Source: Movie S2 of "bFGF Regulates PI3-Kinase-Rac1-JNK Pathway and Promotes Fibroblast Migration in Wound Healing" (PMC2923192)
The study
The authors culture primary skin fibroblasts from 3-day-old rats, scratch a confluent layer with a pipette tip (linear wound, nominally 500 µm wide) and film it, to study how the growth factor bFGF affects cell movement separately from cell division. Mitomycin-C (5 µg/ml, given for 24 h before wounding) is used to block proliferation; the medium contains 0.5% serum.

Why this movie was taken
It is the bFGF-treated condition (100 ng/ml, added just before wounding); a companion movie shows untreated control cells. Single panel, greyscale microscope images with no fluorescent marker. The wound runs vertically, with cell layers at left and right in the first frame. The recording covers 24 h. The text says 1 h intervals, but the file has 144 frames, which would fit about 10 min per frame, so the interval is unsure. No clock or scale bar is visible in the frames supplied. The thin vertical line and dark round spots are not explained.

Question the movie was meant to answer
How do the fibroblasts and the wound area behave over 24 h in the presence of bFGF?

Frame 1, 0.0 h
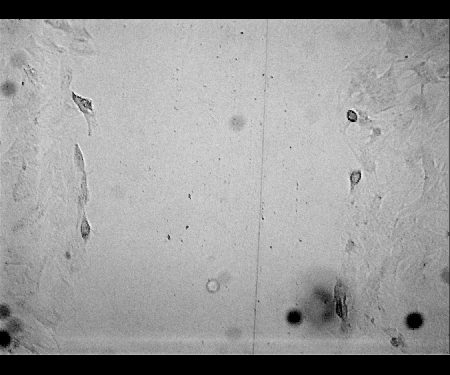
Dermal fibroblasts are the motile, matrix-building cells that repopulate damaged skin. Here, primary rat fibroblasts form a confluent layer that a pipette tip has just split, so the cells at each margin have lost their neighbours on one side. In fibroblast cultures generally, such a free edge releases contact inhibition: cells push out actin-driven lamellipodia, grip the substrate through integrin adhesions and pull their rear forward by myosin contraction. bFGF binds FGF receptor tyrosine kinases, which can feed Ras–ERK, PI3K and Rac signalling and so promote both migration and division. Because mitomycin-C crosslinks DNA and low serum withholds other mitogens, any filling of the gap should come mainly from cells moving or spreading.

At this moment the layer is freshly injured and has not visibly begun to respond. The wound holds no spread cells, and both margins run roughly straight along the scratch. Behind them the fibroblasts lie so flat and thin that they barely give contrast. At the edge a few cells are rounded, teardrop-shaped or drawn into spindles parallel to the cut, standing out because they are thicker; the tip probably tore their adhesions and made them retract. Whether these cells will respread or die cannot be told yet, and no broad lamellipodia clearly reach into the gap.

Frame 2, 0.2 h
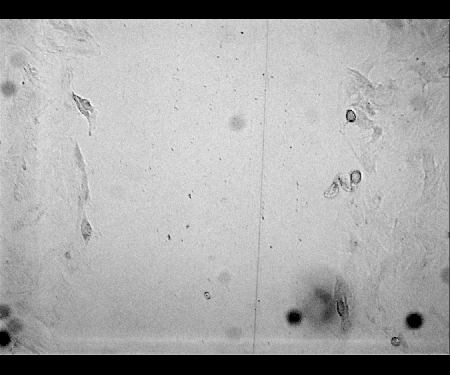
Both margins are still settling from the injury; the fibroblasts have not begun a collective advance, and the wound is essentially as wide as before. On the right, the teardrop-shaped edge cell has drawn in its tail and become round, and a cell near the bottom of that margin has also rounded up. Losing adhesions lets cortical actomyosin tension pull a cell toward a sphere, so these cells are probably still detaching or dying after the scrape, though rounding can be reversible.

A folded ribbon now lies against the first of these cells on the gap side. It is probably torn cell material or matrix that drifted in; its sudden appearance and coiled form make a crawling protrusion less likely, but a blebbing cell remains possible.

At the upper left, a flat cell shows a broader edge toward the gap, perhaps early lamellipodial spreading. The left spindles look paler, which could mean flattening, but a slight focus change could also explain it.

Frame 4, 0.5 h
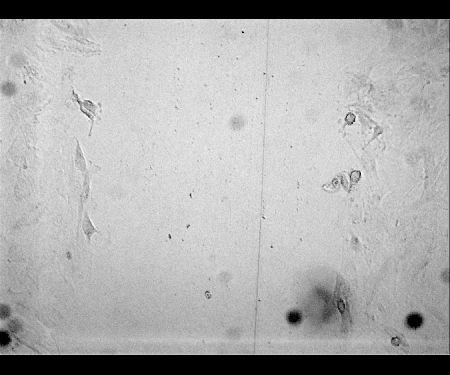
The margin fibroblasts have begun to reorganise their protrusions, moving from passive recoil toward active shape change, though neither sheet has advanced and the wound is about as wide as before. On the left, the lowest spindle has become triangular, with a short point toward the gap, and the uppermost has a small irregular fringe on its gap side. Local Rac-driven actin assembly and new integrin adhesions could produce such protrusions. bFGF may be promoting this, but injury and the free edge could suffice.

On the right, a cell just behind the upper rounded one has sharpened into an angular body with a thin process, running obliquely toward the wound. This could be a new protrusion or a tail left by retraction. The rounded cell is paler and rougher in outline, and the one at the bottom now has flat, tapering extensions, unless it overlies another cell. This weakens my earlier suggestion that these cells are dying; some may be respreading. The ribbon merely refolds, without crawling.

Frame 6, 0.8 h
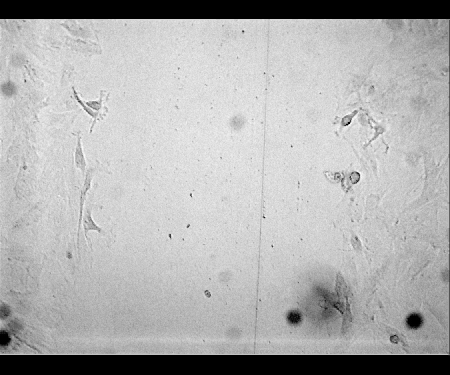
Several edge fibroblasts are now respreading and polarising, with the strongest new protrusions facing the gap, although the sheets have still not advanced. At the lower right margin, the rounded cell first pushes a ragged process toward the wound, then extends it into a broader fringe as its body flattens. The flat spindle beside it barely changes, so the tapering extensions I gave this cell earlier probably belong to that neighbour.

The uppermost rounded cell on the right has become teardrop-shaped, with a small gap-facing fringe and a tail toward the sheet. This argues against death for both cells and fits renewed adhesion with front–rear polarity, probably Rac-driven actin assembly in front and myosin contraction behind. On the left, the uppermost body has opened into a V of two dark lobes with several fingers facing the gap, so it may be two cells pressed together. The triangular cell's foot has widened, while the middle spindle lengthens along the margin.

The cell beside the ribbon stays round, so recovery is uneven. Without the control, bFGF's contribution cannot be separated from injury alone.

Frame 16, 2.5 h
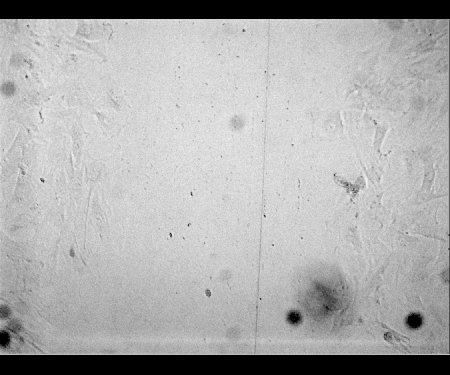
The edge fibroblasts have largely finished respreading and are becoming flat, migratory cells, so the margins now edge into the wound. The upper right teardrop cell fans a fringe toward the gap by about 1.3 h, then thins until its nucleus shows through a broad, faint body by 2.0 h. At the upper left, the two-lobed body resolves into two flat cells by about 1.5–1.7 h, each with its own nucleus and its own gap-facing front. They were probably neighbours pressed together by the scrape rather than daughters, because both lobes were already visible within the crumpled body and no mitotic rounding preceded their separation. The left spindles below them flatten mostly by 1.7 h. The angular right cell lags, holding its dark, branched shape until 2.2 h before broadening. A focus shift near 2.3 h probably exaggerates the paling, but the changed outlines support real spreading.

Actin polymerisation and new integrin adhesions are probably outpacing cortical contraction. The gap remains wide and free of separate crawling cells, so the small advance is mainly spreading rather than translocation.

The round cell by the ribbon loses its smooth outline and merges into a granular, lobed clump without spreading; it is probably dying or debris-bound.

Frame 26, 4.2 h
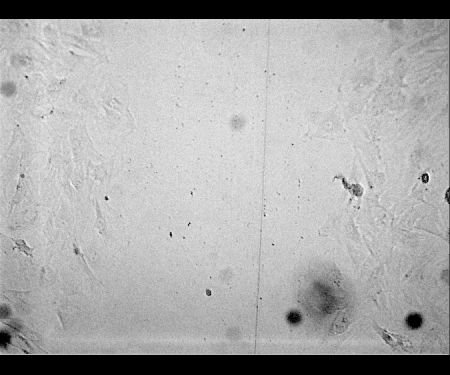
The leading fibroblasts are now extending individual fronts into the wound, so both margins become jagged rather than advancing as even sheets. The upper right cell broadens into a flat, angular body reaching toward the gap, but its nucleus shifts little. Below it, thin edges and a spindle-shaped cell emerge from about 3.4 h, and near the bottom of that margin another cell becomes clear by 3.9 h, with its nucleus close to the front. On the left, the paired upper cells push their fronts slightly forward. The triangular cell draws back into a narrow spindle, while a different cell below it, marked by a dark granule, sends a long process obliquely gapward as its body stays nearly in place. Actin-driven protrusion and new adhesions probably lead here, with rear release lagging.

Behind the right margin, a granular cell-like body appears at 3.7 h and compacts into a small sphere by 4.2 h. Behind the left margin, another flat cell also darkens and contracts from about 3.9 h. This may be contraction and death, perhaps mitomycin toxicity; mitotic rounding or settled debris remain possible. No daughter cells are seen. The ribbon-associated clump condenses, which fits death or debris, although short thin processes below it leave a living cell possible.

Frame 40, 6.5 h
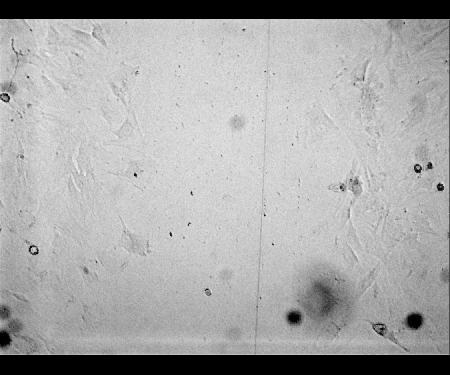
The left-margin fibroblasts have moved from protruding to translocating: cell bodies now follow their fronts into the wound. One cell just ahead of the left edge flattens by about 5.4 h, then travels gapward with a broad ragged front and a narrow tail pointing back to the sheet. This suggests that actin-driven protrusion is now coupled to myosin-driven rear release. Above it, a dark particle is carried gapward with a spread cell, mostly after 5.7 h, while particles in the open wound stay put, so traction rather than drift probably moves it.

The right margin advances less. Its upper lead cell hardly moves, and the lowest cell shifts gapward by about 5.4 h, then stalls with a long tail, perhaps from slow rear detachment.

Behind the left margin, two cells contract into spheres, one leaving a branched thread, probably retraction fibres. Detachment, death or mitotic rounding could explain this. The paired right spheres are not convincing daughters: the second probably came from a body already at the field edge.

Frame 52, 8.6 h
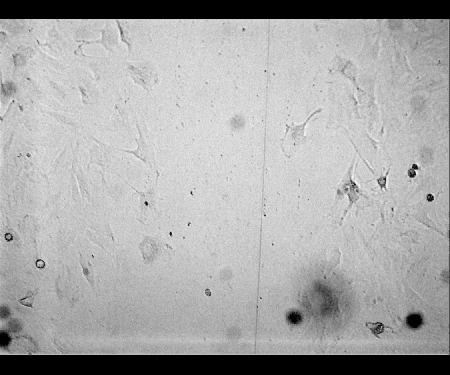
The fibroblasts are now breaking up the margins as individual migrants. The upper right lead cell, nearly stationary earlier, narrows by about 7.9 h, then breaks free into the wound, a ragged front ahead and a thin tail pointing back to the sheet. It probably needed myosin contraction to release its rear adhesions. A focus change may exaggerate its sharper look, but not its displacement.

The left cells keep advancing, unevenly. The particle-carrying cell jumps gapward mainly around 8 h, while the lower cell loses its tail and becomes disc-shaped, suggesting weakened front–rear polarity. The lowest right cell also shortens its tail without moving its body forward, so rear release alone does not produce advance.

The ribbon clump now sits on a branched body with lengthening arms, which tips the balance toward a living fibroblast, perhaps one gathering debris. Behind it, another cell shrinks to a small body on thin processes, from retraction or injury. No division is evident, so migration and spreading explain the narrowing gap.

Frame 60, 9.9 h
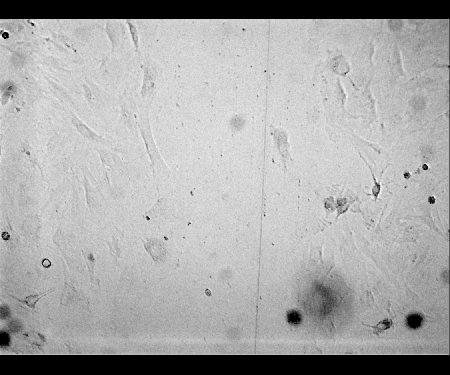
The most advanced fibroblasts are still motile, but several have turned to lie along the wound instead of across it. The free cell from the right margin loses its tail by about 9.1 h, spreads into a pale disc while shifting gapward, then narrows into a spindle parallel to the wound. On the left, a star-shaped edge cell withdraws the long process linking it to the sheet by 8.9 h and stretches along the margin; the cell above narrows similarly by 9.7 h. Rear release probably let each cell rebuild its polarity on a new axis, so fast shape change brings little closure here.

The lower left disc cell regains a tapered rear and moves slightly gapward, while a nearby wound particle shifts back toward it, perhaps caught by retrograde actin flow. The particle-carrying cell is now so flat that little shows but its particle and an oblique rear edge.

On the right, the clump-bearing cell retracts its upper arm as its load separates into two granular lobes; without respreading daughters, this is not convincing division. The shrunken cell behind lengthens slightly but stays small and dark on thin arms, so it has not respread.

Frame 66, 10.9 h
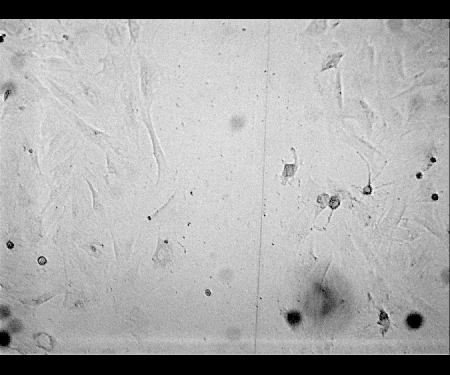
The most advanced fibroblasts keep crawling, but changes of direction now cost them progress across the wound. The free cell from the right margin broadens at its lower end by 10.2 h, tapers behind, and moves along the wound. It then contracts into a compact body with several short processes by 10.4–10.6 h and ends with one hooked arm, slightly closer to its own sheet. Competing protrusions have probably replaced a single front, so motility continues without closure.

On the left, the former disc cell creeps gapward and covers the nearby particle, which barely moves. The particle-carrying cell shows mainly as a straight, oblique line that lengthens gapward from its particle. A faint lamella on the gap side at about 10 h suggests that this is the taut rear edge of a very flat cell rather than a thin spindle. The star-shaped cell, now elongated, advances slightly.

The right margin is more contractile: the upper round cell becomes angular, and the small branched cell rounds up again on thin arms. The clump's two lobes look smoother and more cell-like, but neither respreads, so division is still unproven.

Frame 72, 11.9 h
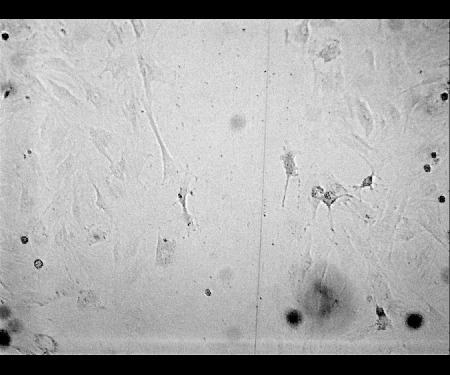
The clearest advance comes from a leading fibroblast on the left that abruptly releases its rear. Its oblique rear edge stays anchored beside the particle until 11.6 h; by 11.7 h that line is gone, and a dark, branched body lies farther into the wound, with the particle apparently carried along by about a tenth of the original gap within one frame interval. Stored tension probably recoiled the cell toward its front once its rear adhesions failed, turning a broad, nearly invisible cell into a short, thick one.

The free cell from the right margin resolves its competing processes into one axis. It elongates by 11.4–11.6 h, then keeps a ragged upper end and a thinning lower tail, reversing its earlier direction along the wound with little closure.

The star-shaped left cell lengthens and widens its foot. On the right, the small branched cell becomes angular again, and one clump lobe grows angular, with clear processes, while the other stays round. Neither lobe separates as a spread daughter, so division remains unproven.

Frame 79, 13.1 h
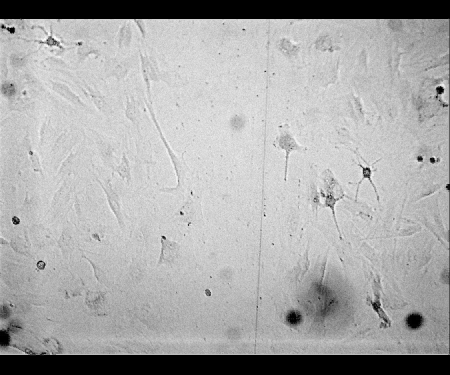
The fibroblasts are cycling between contraction and respreading, so motility stays high but closure is small. On the left, the cell that recoiled into the wound pales and flattens by 12.4 h beside its particles, gaining little ground. It has probably rebuilt adhesions at its new position after releasing tension. Above it, the foot at the end of the long strand shifts farther into the gap while the strand behind it thins and straightens, as expected of a flat front drawing out a taut tail.

The free cell from the right margin withdraws its tail by 12.1 h, shortens, then grows a broad front and new tail by 13.1 h. It moves mainly along the wound: polarity is restored, but not aimed across it. Higher on that margin, another cell shifts gapward and becomes compact.

Behind both margins, contraction continues. The small branched cell keeps a compact body as its thin arms lengthen, whether by protrusion or as retraction fibres. Behind the left margin, a similar star-shaped cell appears abruptly by 12.8 h, probably from a collapsed flat cell. The clump's round lobe flattens into a granular patch, which could be a second cell but does not establish division.

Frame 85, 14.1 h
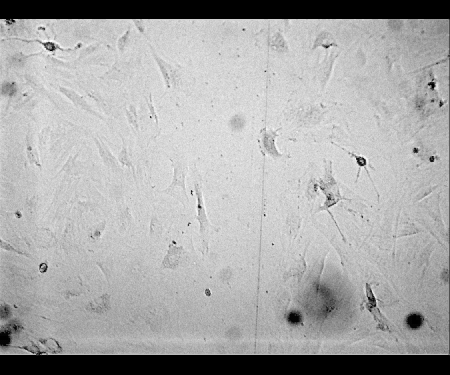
The migrating fibroblasts are releasing their rears and re-aiming, and this time some of the motion crosses the wound. On the left, the long strand holds until 13.3 h, then most of it vanishes by 13.4 h, leaving a short dark remnant near its upper end. Its foot stays in the gap and becomes a pale, branched cell, so the strand was probably that cell's taut tail. A wedge-shaped cell near the strand's upper end then broadens gapward. The particle-carrying cell draws into a dark spindle along the wound by 13.8 h and shifts slightly gapward.

The free right cell replaces its tail, then becomes a crescent by 14.1 h, its convex side toward the gap. It gains clear ground, about 6% of the original gap in an hour, consistent with actin protrusion in front and myosin contraction behind.

Behind it, a cell contracts by 13.4 h, pulls away from a thin process and respreads flat by 13.8 h. A pale cell was already nearby, so this is not evidence of division. Both branched cells stay contracted with fewer arms.

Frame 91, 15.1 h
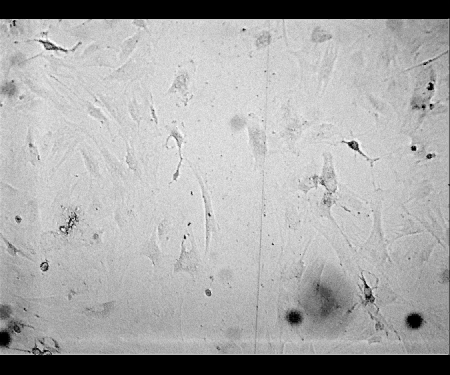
The leading fibroblasts still gain ground across the wound, though some spend their effort along it. The free right cell loses its crescent by 14.4 h, then flattens into a pale elongated body slightly farther into the gap, probably as new adhesions spread it. On the left, the wedge-shaped cell broadens gapward, and the lower particle-bearing disc becomes triangular and advances slightly. Between them, the pale branched cell contracts by 14.3 h, stretches into a thin strand, and ends with its body shifted along the wound, trailing a swollen tail. The particle-carrying cell likewise lengthens into a curved spindle along the wound.

Both contracted branched cells regain a spindle shape. The right one merges several lower arms into one forked process by 14.8 h and shifts slightly gapward, suggesting that competing protrusions gave way to one axis. Its body stays small and dark, so it has repolarised rather than respread.

Within the left sheet, a dark granular clump appears abruptly at 14.8 h and loosens into a bubbly patch. Apoptotic blebbing is plausible, perhaps from mitomycin damage, but settling debris could look similar.

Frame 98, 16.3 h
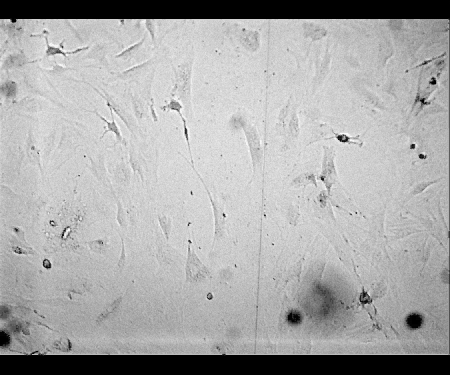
The leading fibroblasts are closing the wound slowly from both sides, while cells behind them still contract and re-aim. On the left, the particle-carrying cell widens its lower body and shifts gapward, and the triangular cell below also gains ground, trailing a taut tail. A pale cell high on the right moves steadily into the wound; the free right cell only narrows and drifts slightly.

The strand-bearing cell heads along the wound. Its tail reaches the particle cell's tail by 15.8 h, then straightens as the swelling in it moves toward the cell body, probably cytoplasm drawn back under tension. Whether the tails adhere or merely overlap is unclear.

The right branched cell also edges gapward as its spindle gives way to several arms, so its single axis was temporary. Within the left sheet, a flat cell contracts into a star by 15.9 h. The granular clump disperses into vesicles around a bright core, which fits apoptotic fragmentation but could be debris spreading.

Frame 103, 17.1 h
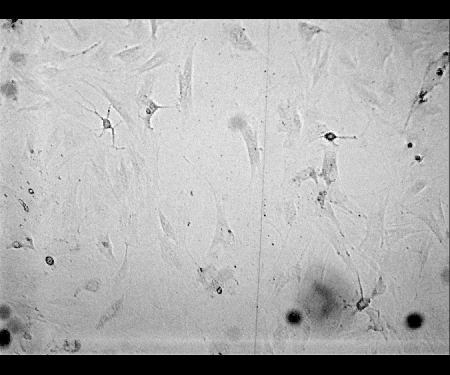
Tail release drives the largest movements here, and its direction decides whether the wound gains ground. On the left, the strand-bearing fibroblast loses its long tail by 16.4 h, recoils into stubby arms and shifts back toward its own sheet, ending as a small branched body with one arm touching a flat neighbour. The particle-carrying cell keeps its own thin tail and widens its front, so the two tails probably overlapped or held only weakly. The triangular cell below frees its taut tail by 16.6 h and becomes a lobed, flat cell farther into the gap. A nearby particle moves with it, as traction on the cell surface would cause.

The right branched cell retracts most arms and advances, trailing one straight arm, now polarised across the wound. Within the left sheet one star-shaped cell respreads, while another compacts on thin arms.

The granular clump's vesicles thin out as its core moves away from the wound, past stationary debris. Loose apoptotic remains or transport by an unseen flat cell could both explain this.

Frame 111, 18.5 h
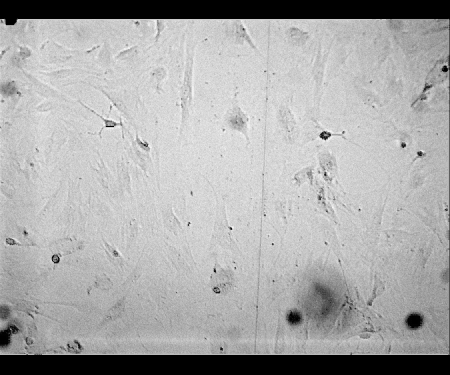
The wound gains little in this interval because the fibroblasts' fastest movements again follow rear release and run mostly along it. The free right cell stays elongated until 18.1 h. By 18.3 h its tail has been drawn up along the wound, leaving a compact body, probably as stored tension pulled the rear toward the front.

On the left, the small branched cell lengthens by 17.6 h while still linked to its flat neighbour. It loses that arm by 18.0 h, then moves along the wound and slightly back toward its sheet. The neighbour stretches parallel to the wound. Lower down, the lobed cell rounds its outline and creeps slightly gapward, while the particle at its edge lags and ends on its rear side, so traction no longer carries the two together. The right branched cell creeps forward and shortens its trailing arm.

Behind the right margin, a contracted body flattens or detaches by 17.8 h, leaving fine processes.

The granular clump's remains slide away from the wound and disappear by 17.6 h while nearby specks stay put, so loose apoptotic fragments or debris remain plausible.

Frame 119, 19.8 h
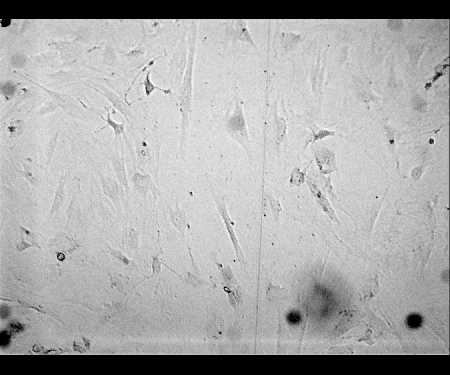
The leading fibroblasts mostly re-aim along the wound, so the gap narrows little. On the left, the lobed particle-bearing cell narrows by 19.3 h into an oblique spindle, its body slightly nearer the gap centre. The flat cell above collapses sideways by 19.6 h into a thicker spindle, keeping its particle. In both, side adhesions probably released, letting myosin tension narrow the cell while its ends held. The free right cell regains pointed ends but stays put.

The right branched cell does the opposite: from 19.0 h its dark, compact body flattens into a paler wedge, another recovery from contraction, with little net advance. Within the left sheet, a pale flat cell contracts by 19.1 h and ends as a dark body on long arms, while the older star-shaped cell beside it becomes crescent-shaped.

The clump resolves into a rounded granular cell, a broad oval one and a spindle. This favours several debris-laden cells that had overlapped, rather than one cell carrying a load; division was not seen.

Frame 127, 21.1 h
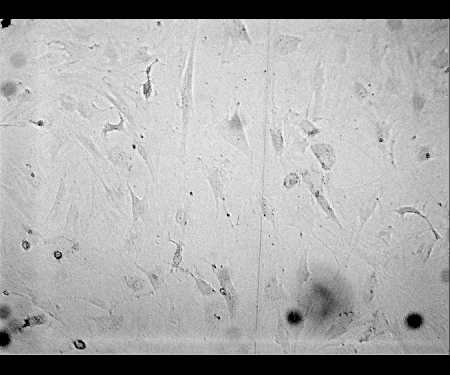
The left fibroblasts gain ground mainly through second-row cells catching up, while a leader reverses. The particle-carrying spindle holds until 20.0 h, then by 20.3 h its lower end has let go and it shortens along the wound, becoming a pale, flat cell slightly nearer its own sheet. Failed adhesions probably released its tension and allowed respreading. Below and behind it, a small cell lengthens by 20.5 h, then carries its body gapward by 21.1 h and becomes branched. A neighbour farther back also moves gapward, so advance is no longer confined to the front row.

On the right, the branched cell, dark again around 20.5 h, flattens gapward with one dark edge. The free right cell barely moves.

Behind the margins, contraction continues: a branched cell appears abruptly at 20.3 h on the right, probably from a flat one, and bends into a crescent. Far left, a triangular cell becomes a small sphere by 21.0 h; death, detachment or mitotic rounding remain possible.

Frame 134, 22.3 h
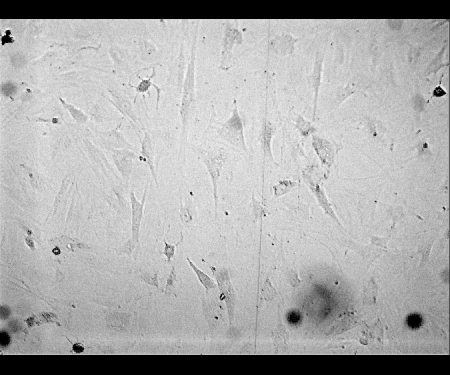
The right-margin fibroblasts still creep into the wound, while contraction behind both edges continues and is partly reversed. A narrow right cell shifts gapward and bends, the branched cell above the former clump pales and advances slightly, and the rounded granular cell becomes oblong by 21.8 h and edges gapward. New adhesions are probably spreading their fronts.

On the left, the particle-carrying cell gathers its branched rear into one straight tail by 21.8 h. Its particle stays behind, so it was probably only loosely attached or never carried by that tail. The small second-row cell loses its arm to its neighbour by 21.5 h, compacts and slips back; the neighbour narrows to a spindle. Second-row gains are therefore reversible too.

Crescent cells behind both margins flatten by about 22 h, arguing against terminal contraction. Meanwhile a star-shaped left cell compacts on many thin arms, and a far-right cell contracts abruptly from 21.8 h to a dark body; injury, detachment or mitotic rounding remain possible.

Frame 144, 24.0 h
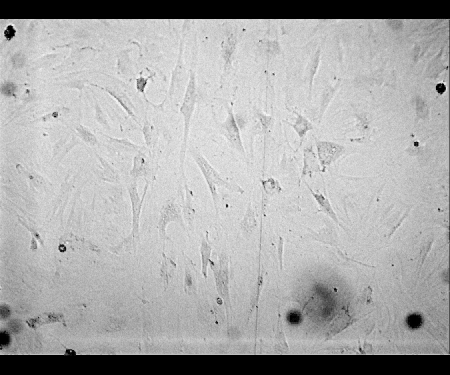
At the end of the recording the fibroblasts are still migrating, as scattered individuals, and the wound is partly populated from both sides without becoming a continuous layer. The small branched left cell lengthens by 22.8 h, then becomes an arch by 23.2 h, its broad front moving along the wound and its arms trailing, and flattens by 24.0 h. Actin protrusion has probably replaced several competing arms with one front. The former particle-carrying cell shortens its long straight tail, broadens, and by 24.0 h has drawn itself into an oblique spindle, with at most a faint extension toward the gap. The dark spindle below turns parallel to the wound.

On the right, the rounded granular cell creeps gapward through the whole interval, stretching and compacting as it goes. Behind that margin, the abruptly contracted cell becomes a dark sphere by about 22.7 h and sheds its last processes by 23.2 h, favouring detachment or death.

With no convincing division followed through to daughters, migration and spreading best explain the repopulation. Motility persisted for 24 h in bFGF, but how much bFGF added requires the control.

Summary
Skin fibroblasts close a gap by coupling actin-driven protrusion and adhesion at the front to myosin contraction and release at the rear. At 0 h the wound held no spread cells, and the edge cells were rounded or spindle-shaped after the scrape. From about 0.5 to 2.5 h they respread and polarised toward the gap, so the first small advance was mainly spreading. By 4.2 h individual fronts made the margins jagged. Cell bodies followed on the left by 6.5 h, and a right leader broke free near 8 h. By 11.9 h the most advanced opposing cells were separated by roughly a third of the original gap. Thereafter leaders repeatedly stretched, released their tails, recoiled and respread, often along the wound, so progress was uneven and partly reversible. Second-row cells were also moving gapward by 21.1 h. At 24.0 h fibroblasts were scattered across the wound, without forming a continuous layer. The molecular steps are inferred from shape and from other work.

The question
With bFGF present, fibroblasts from both sides stayed motile for 24 h and progressively populated the wound, mostly as loosely connected individuals. Of the area that was clear at the start, roughly 60–80% carried cell-like texture by the end, but not as a continuous layer. The frames at 0.0, 4.2, 11.9, 17.1 and 24.0 h show this sequence. No division was convincingly followed to daughters, so migration and spreading best explain the filling, consistent with mitomycin treatment, although cells entering from outside the field or missed divisions cannot be excluded. The movie answers the descriptive question clearly, but by itself it cannot show bFGF's effect. In the companion movie without bFGF, the same texture measure filled only about 18–34% of the initially clear area, and most of that gain came in the first half. This supports faster, more sustained invasion with bFGF, as reported for human fibroblasts treated with mitomycin (PMC4171528). It is still one field per condition, with different starting widths and amounts of debris. Rates remain uncertain because the frame interval is unsure; the control has 114 frames, not 144.

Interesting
1. Cells behind the margins repeatedly collapsed into star-shaped bodies on thin arms, and some respread (for example, 17.1–19.8 h), one right-hand cell only after about 11 h. This could reflect bursts of RhoA–myosin contraction, mitomycin stress or phototoxicity. Mitomycin at 30 µM, about twice the dose here, blocked scratch closure by human dermal fibroblasts (PMC7529912), so it may do more than stop division. Reversibility is fairly certain for some cells; the cause is not. Test with a RhoA sensor, ROCK inhibition, a death dye, and controls without mitomycin or with less light.

2. Some of the largest jumps followed tail loss, forward at 11.7 h but back toward the sheet at 16.4 h. Rear detachment may therefore limit speed, while the remaining adhesions set direction. I am moderately confident. Test with labelled paxillin, traction-force microscopy, laser cutting of tails, and calpain or myosin inhibition.

3. Many leaders turned parallel to the wound, and several cells still lie that way at 24.0 h. Scratch grooves or residual matrix could guide them, or uniform bFGF may promote motility without giving direction. The alignment is visible; its cause is a guess. Compare scratches with removable-barrier gaps, and uniform bFGF with a gradient, while tracking orientation.

